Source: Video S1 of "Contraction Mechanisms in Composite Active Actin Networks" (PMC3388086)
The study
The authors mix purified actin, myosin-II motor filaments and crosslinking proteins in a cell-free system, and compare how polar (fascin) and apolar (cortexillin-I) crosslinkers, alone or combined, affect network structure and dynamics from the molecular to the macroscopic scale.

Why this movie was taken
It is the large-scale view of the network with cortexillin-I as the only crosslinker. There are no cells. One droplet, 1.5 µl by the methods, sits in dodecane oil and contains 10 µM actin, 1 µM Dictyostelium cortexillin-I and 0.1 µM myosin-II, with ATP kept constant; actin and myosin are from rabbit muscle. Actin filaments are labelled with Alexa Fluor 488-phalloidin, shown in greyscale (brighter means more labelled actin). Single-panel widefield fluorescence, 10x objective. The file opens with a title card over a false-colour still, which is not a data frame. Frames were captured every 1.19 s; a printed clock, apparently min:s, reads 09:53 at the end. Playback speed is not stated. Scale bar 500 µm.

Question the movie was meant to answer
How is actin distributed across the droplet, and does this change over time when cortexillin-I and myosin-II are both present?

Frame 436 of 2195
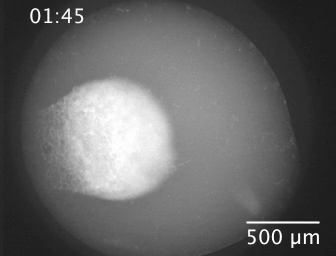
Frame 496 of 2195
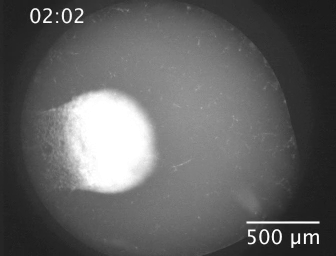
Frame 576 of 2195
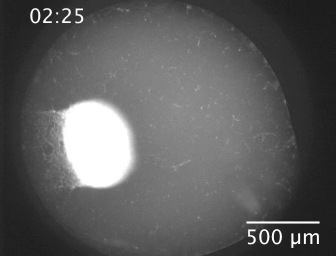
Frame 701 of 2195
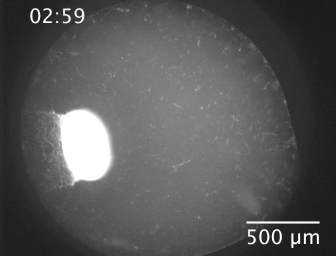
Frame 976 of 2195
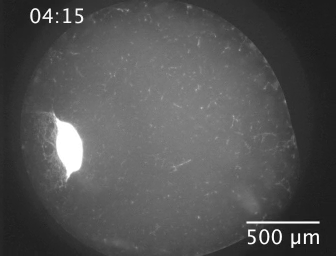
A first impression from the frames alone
Compaction is close to constant fractional shrinkage, faster across the body than along it. Seen: from rough outlines in the sampled frames (02:21 to 04:15), the body's width toward the anchor falls from about 480 to 180 µm and its length from about 620 to 345 µm. The logarithmic rates are about 0.008 to 0.009 per second across and 0.005 per second along, with scatter but no clear downward trend. Inference: much of the fall in free-edge speed that my notes put down to stiffening may simply reflect a shorter gel. Each remaining piece still shortens at a similar fractional rate, as expected if contractile units act in series. Pinned corners could slow the long axis. A dense gel that jams progressively should lose fractional rate, and that is not evident until later.

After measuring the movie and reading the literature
One gel's fractional shrinkage slows only mildly
In one drop, a dense contracting actin-myosin gel lost about 0.9% of its width and 0.4-0.5% of its length each second for nearly two minutes, with a mild slowing, after a much faster start; why it does so was not tested.

The decisive tests could not be run. There is one cortexillin-only droplet, no gel of another size, and the dense body is almost entirely clipped white. What follows describes one droplet; the mechanism is untested.

The rates quoted by the first reader are right. From 141 to 256 s width falls at about 0.0085 per second and length at 0.0042-0.0046, at all four thresholds. The claim of no clear downward trend is not right. Width rate falls over 141-240 s in six of six settings, by 7-9% at the highest threshold and about 30% at a lower one; length and area rates fall in five of six. 'Only mildly declining' is the fair wording. For length, an exponential with an offset beats a pure one at four of four thresholds.

A simulated shrinking ellipsoid suggests that a strong slowdown of width would still have been visible, but only one decline was simulated and a milder one is not excluded. It also suggests that the true length rate falls. Segmentation with relative thresholds on the fascin droplet finds its rate collapsing about twentyfold, so a large decline can be detected.

Does a shorter gel explain the slower edge? In part. From 160 to 240 s edge speed nearly halves while speed over width stays within 0.0085-0.0096, but it is less steady just outside. In the first 30 s area loss dropped from 0.055 to about 0.015 per second, which size alone does not explain. Units in series cannot be seen. Early texture motion was roughly linear in position in six of six frame pairs, though the two halves differed at least twofold in two of them.

As the lower corner detaches, around 250-270 s, width almost stops in six of six settings. Length shortens faster, but part of this is tip loss, and with tips removed the speeding up begins at about 240 s. Area loss then stalls at 290-300 s. One such event is consistent with pinned corners restraining the long axis and does not prove it. The composite droplet shows the reverse anisotropy, so the full pattern repeats in none of the four other movies opened. Foreshortening at the drop's edge remains a rival.

The paper's Fig 1E already plots area on a log axis with a near-straight stretch. Later work, most closely PMC5067607, reports size-proportional edge speed, exponential late decay, coupled axes and boundary control. What remains is a modest further case.

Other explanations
1. Viscoelastic or poroelastic relaxation towards a final size (about 30%). For: offset forms fit better for width at 3 of 4 thresholds and for length at 4 of 4; PMC6018151 finds exponentially decaying edge speed. Against: the width offset is near zero at threshold 250, and arrest near 315 s looks abrupt. Not separable here.
2. Clipping and glare account for much of the apparent constancy (about 15%). For: the size of the downward trend depends on threshold (7-30%), and at threshold 250 the simulated decline looks almost flat for its first two thirds (8.0, 7.1-7.5, then 4.5-5.1 in the cases with least blur or a broad tail). Against: mean rates agree at 4 of 4 thresholds, edge offsets of 0-9 px keep width rates within a narrow range before 240 s, and the simulated decline is obvious over the full window.
3. Anisotropy from tilt and foreshortening at the curved drop edge, not anchors (about 35% for the anisotropy alone). For: the body moves to the drop margin; S6 has the reverse anisotropy; with tips removed, length speeds up gradually from about 240 s, before full detachment, and in one setting (180, radius 8) it falls from 9.0 to 6.9 at 260-270 s. Against: width nearly halts in 6 of 6 settings as the corner lets go.
4. Progressive jamming or stiffening. A strong form is disfavoured at 141-256 s; a mild one fits the downward trend and is not excluded.

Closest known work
Nearest: PMC5067607 (opened, passages), light-activated actomyosin gels. Same: maximal edge speed rises linearly with size, ascribed to contractile units per length; exponential decay of size at long times; coupled axes with 'hampered contraction along the length'; attachment shapes the outcome. What is left as new: rates along two axes for one dense cortexillin-I gel, and one anchor detachment.
PMC5007339 (opened, passages): telescopic contraction; strain rate did not change significantly from medium to large regions; thin sheet.
PMC6018151 (opened, passages): actin/fascin/myosin drop, isotropic, edge speed decays exponentially (tau about 20 s), poroelastic.
PMC4764591 (opened, passages): microtubule networks, exponential relaxation to a final density; authors argue Poisson ratio about 0.
PMC7173961 (abstract only): contracting actomyosin in extract droplets.

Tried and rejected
A Gaussian-edge, mass-conserving correction for clipping diverged after about 205 s and was discarded; a forward simulation and fixed edge offsets replaced it. Block matching failed after about 107 s as the body saturated. Opening radius 8 at threshold 250 over-erodes the late body (length rates of -3.8 and 35 after 280 s), so its late values are not used. S8 could not be treated as one body. In S4, threshold 0.6 gave a negative rate at 180-220 s, a segmentation jump. Not run: poroelastic model fit, droplets of other sizes.

